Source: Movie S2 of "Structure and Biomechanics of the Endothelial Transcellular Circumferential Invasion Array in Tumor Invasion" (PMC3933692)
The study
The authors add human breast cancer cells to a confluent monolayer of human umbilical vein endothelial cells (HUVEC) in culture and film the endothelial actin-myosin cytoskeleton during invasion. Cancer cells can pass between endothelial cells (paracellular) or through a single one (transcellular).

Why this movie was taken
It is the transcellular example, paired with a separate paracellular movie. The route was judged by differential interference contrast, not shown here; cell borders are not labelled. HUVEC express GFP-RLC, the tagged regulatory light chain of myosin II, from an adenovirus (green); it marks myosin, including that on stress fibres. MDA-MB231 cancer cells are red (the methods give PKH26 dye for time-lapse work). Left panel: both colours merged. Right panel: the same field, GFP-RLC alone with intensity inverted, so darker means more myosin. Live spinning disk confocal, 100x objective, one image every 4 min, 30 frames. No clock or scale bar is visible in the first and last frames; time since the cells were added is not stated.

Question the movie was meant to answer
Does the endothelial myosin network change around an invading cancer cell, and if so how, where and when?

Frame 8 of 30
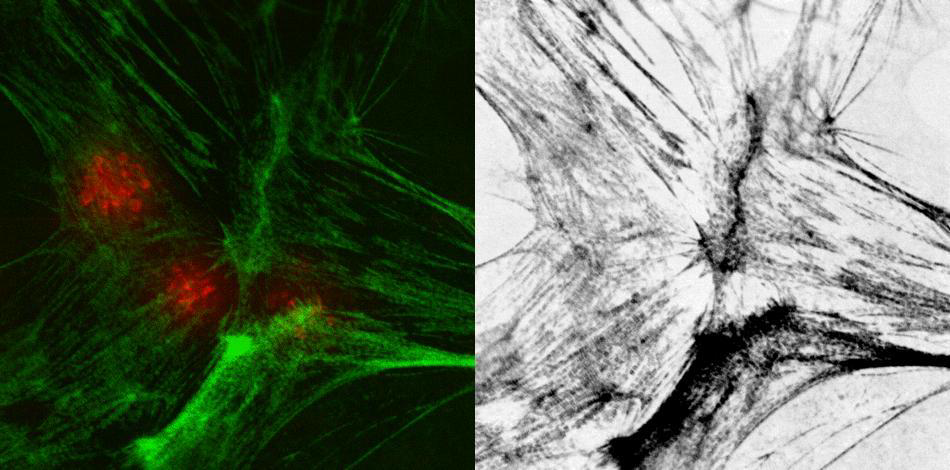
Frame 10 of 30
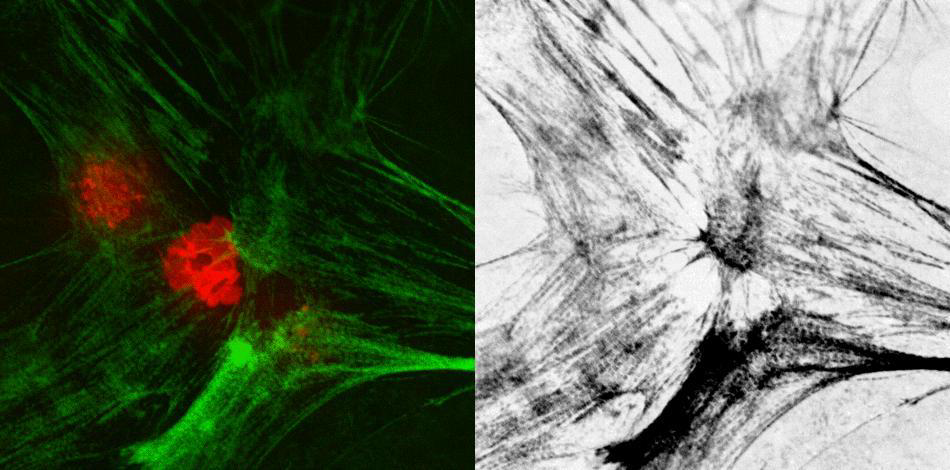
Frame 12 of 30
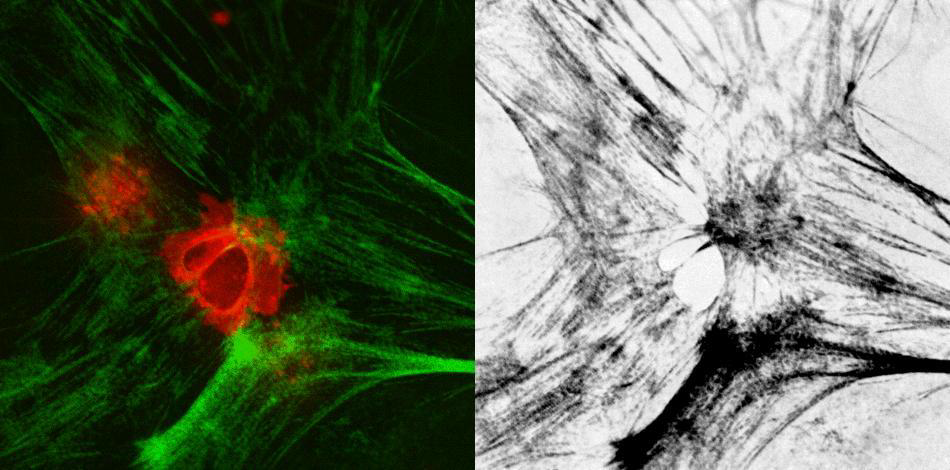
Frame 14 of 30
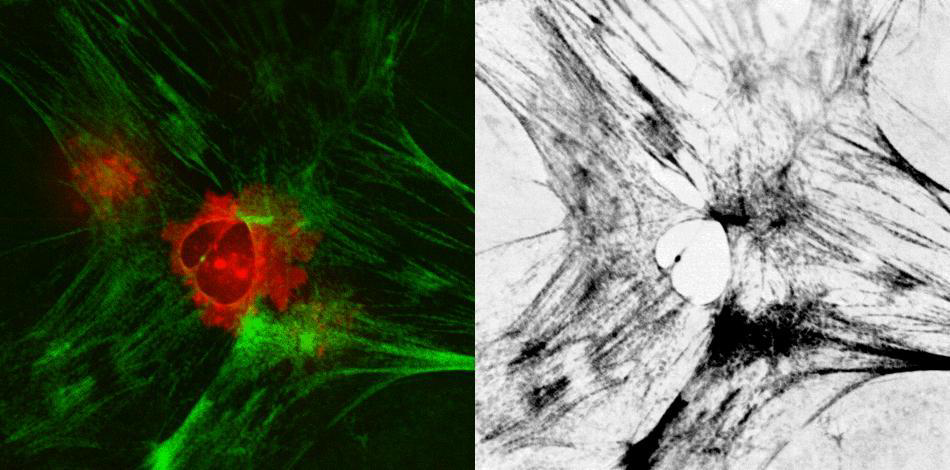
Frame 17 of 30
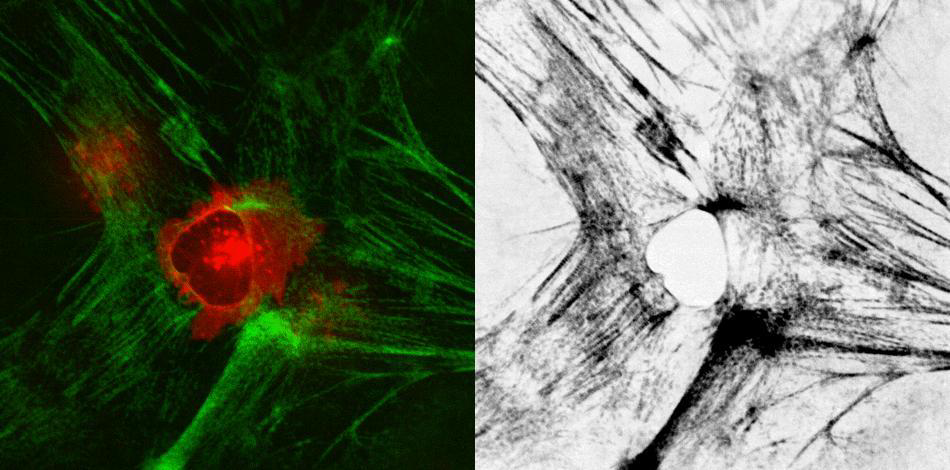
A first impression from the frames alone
One cancer cell straddles an endothelial myosin strand, making twin pores that merge when the strand is lost. Frames: two smooth GFP-RLC-free ovals are sharply bounded by frame 11. A myosin strand and a matching line of cancer cell dye separate them. A compact myosin bead with a fine thread persists at the far margin in frames 14 to 16. Bead, thread and dye line are gone by frame 17, and the opening then widens by about three quarters by frame 20. Inference: the cancer cell folds around the strand, so the dye line would be two apposed cancer membranes with an endothelial tether between them. The bead may be myosin gathered on a thinning or recoiling tether. A load-bearing strand that limits pore size would be a mechanical checkpoint within one passage. One film cannot separate rupture, detachment and disassembly.

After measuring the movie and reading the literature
A fibre splits one invasion hole in two
In one filmed event, a cancer cell pushing into a blood-vessel cell opened two holes either side of one contractile fibre, which became one hole when the fibre was lost; the original paper already describes this event.

What is untested comes first. No file here allows the strand to be cut at the two-pore stage, seen in depth, or followed faster than every four minutes, and there is 1 event in 1 transcellular film. Cause and mechanism are therefore inference.

The event itself is real. As the cancer cell enters, two smooth gaps open in the endothelial myosin by frame 11, with a thin myosin strand between them and cancer dye outlining each gap. The strand is above the pore floor in frames 11-14 and 16, weak in 15, and at the floor from 17. Myosin first forms a wedge at the upper end; in frames 14-16 a compact bead of roughly similar signal sits near the other end on a nearly bare thread, and by frame 17 it has gone.

The opening grows 73% between frames 17 and 20, as the first reader said. That does not show the strand was holding it closed. The joint outline grew by about 72% from frame 11 to 14 with the strand present, showed no step when the strand disappeared, and widened fastest two to three intervals later. These results hold at five thresholds. In favour of a brake, growth slowed around frames 14-16, but a field shift at frame 14 weakens this.

The likely account is a stress fibre that crossed the site, was stretched until part of it lost its myosin, and was lost, joining the gaps. The bead stayed in place over eight minutes, while ends of a laser-cut fibre in a resting cell withdrew within about a minute. The bead is thus more likely a clump on a still connected tether than a recoiling end. Rupture, detachment and disassembly remain unseparated.

No other movie repeats it, 0 of 4. In the paracellular film a fibre crosses the cancer cell but persists. The invasion ablation films begin with established openings; there the authors report that neighbouring fibres replaced the cut ones, which does not test a transecting fibre.

The source paper already reports the finding: two pores transected by a single stress fibre in this movie, stretched and denuded of myosin until it broke and recoiled to form a much larger pore. Figure 1F-H shows it, and Figure 3D's wide gaps are linked to it in the text. Figures 2-6 and S1 show no second twin-pore event. Actomyosin restraint of endothelial openings is known elsewhere. What is left is one area curve, mostly unfavourable to the checkpoint idea.

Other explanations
1) Strand gates pore size (checkpoint). For: hull growth slows at 14-15 at all five thresholds, then widening accelerates. Against: equal fractional widening (about 72%) with the strand present at 11-14; no step at loss; 1 event; field shift at frame 14. Untested by cutting. 0.15. 2) Disassembly or end detachment rather than rupture. For: all signal lost within one interval; bead not recoiling during frames 14-16. Against: bare stretched stretch. 0.4. 3) Strand wholly above or below one continuous opening. For: single plane; S1 bundle is displaced out of plane. Against: dye outlines two ovals matching the myosin gaps in frames 11-13. 0.15. 4) Focus shift removes the strand at frame 17. For: small shifts occur. Against: rim stays sharp and strand does not return in frames 18-30. 0.05. 5) Display or compression artefact. Against: in both panels and in printed Figure 1. Below 0.02. Rivals overlap and do not sum to 1.

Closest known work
Nearest: PMC3933692 (opened, the source): same film, twin pores, bisecting fibre, stretch, break, recoil and larger pore. Left as new: only an area curve for this 1 event and the note that widening did not step at strand loss. PMC5490010 (passages opened): actomyosin cable around toxin-induced endothelial tunnels; cutting the edge widens the tunnel, cutting nearby does not. Same restraint idea; rim cable, no cancer cell, no transecting fibre. PMC4737874 (passages opened): F-actin rings confine leukocyte pores, larger after RhoA loss. Same restraint idea; different invader, no twin pores reported in passages read. The authors' earlier study (their ref 8) was not found by search and not read.

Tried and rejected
The first pore segmentation leaked into dark endothelium; replaced by larger openings and hull areas, then repeated at five thresholds. Frame 23 still has a small leak and is not used. Red septum contrast after frame 13 was not used as proof of loss because vesicles lie beside it. Bead as a freely recoiling end: made less likely by its persistence over frames 14-16 against the fast retraction in S5. Twin pores in S1: looked for, not found. Bleaching and repeated frames checked and excluded as the cause; a refocus or shift at frame 14 is not excluded. Literature searches for twin or merging openings gave no closer case in titles and abstracts.

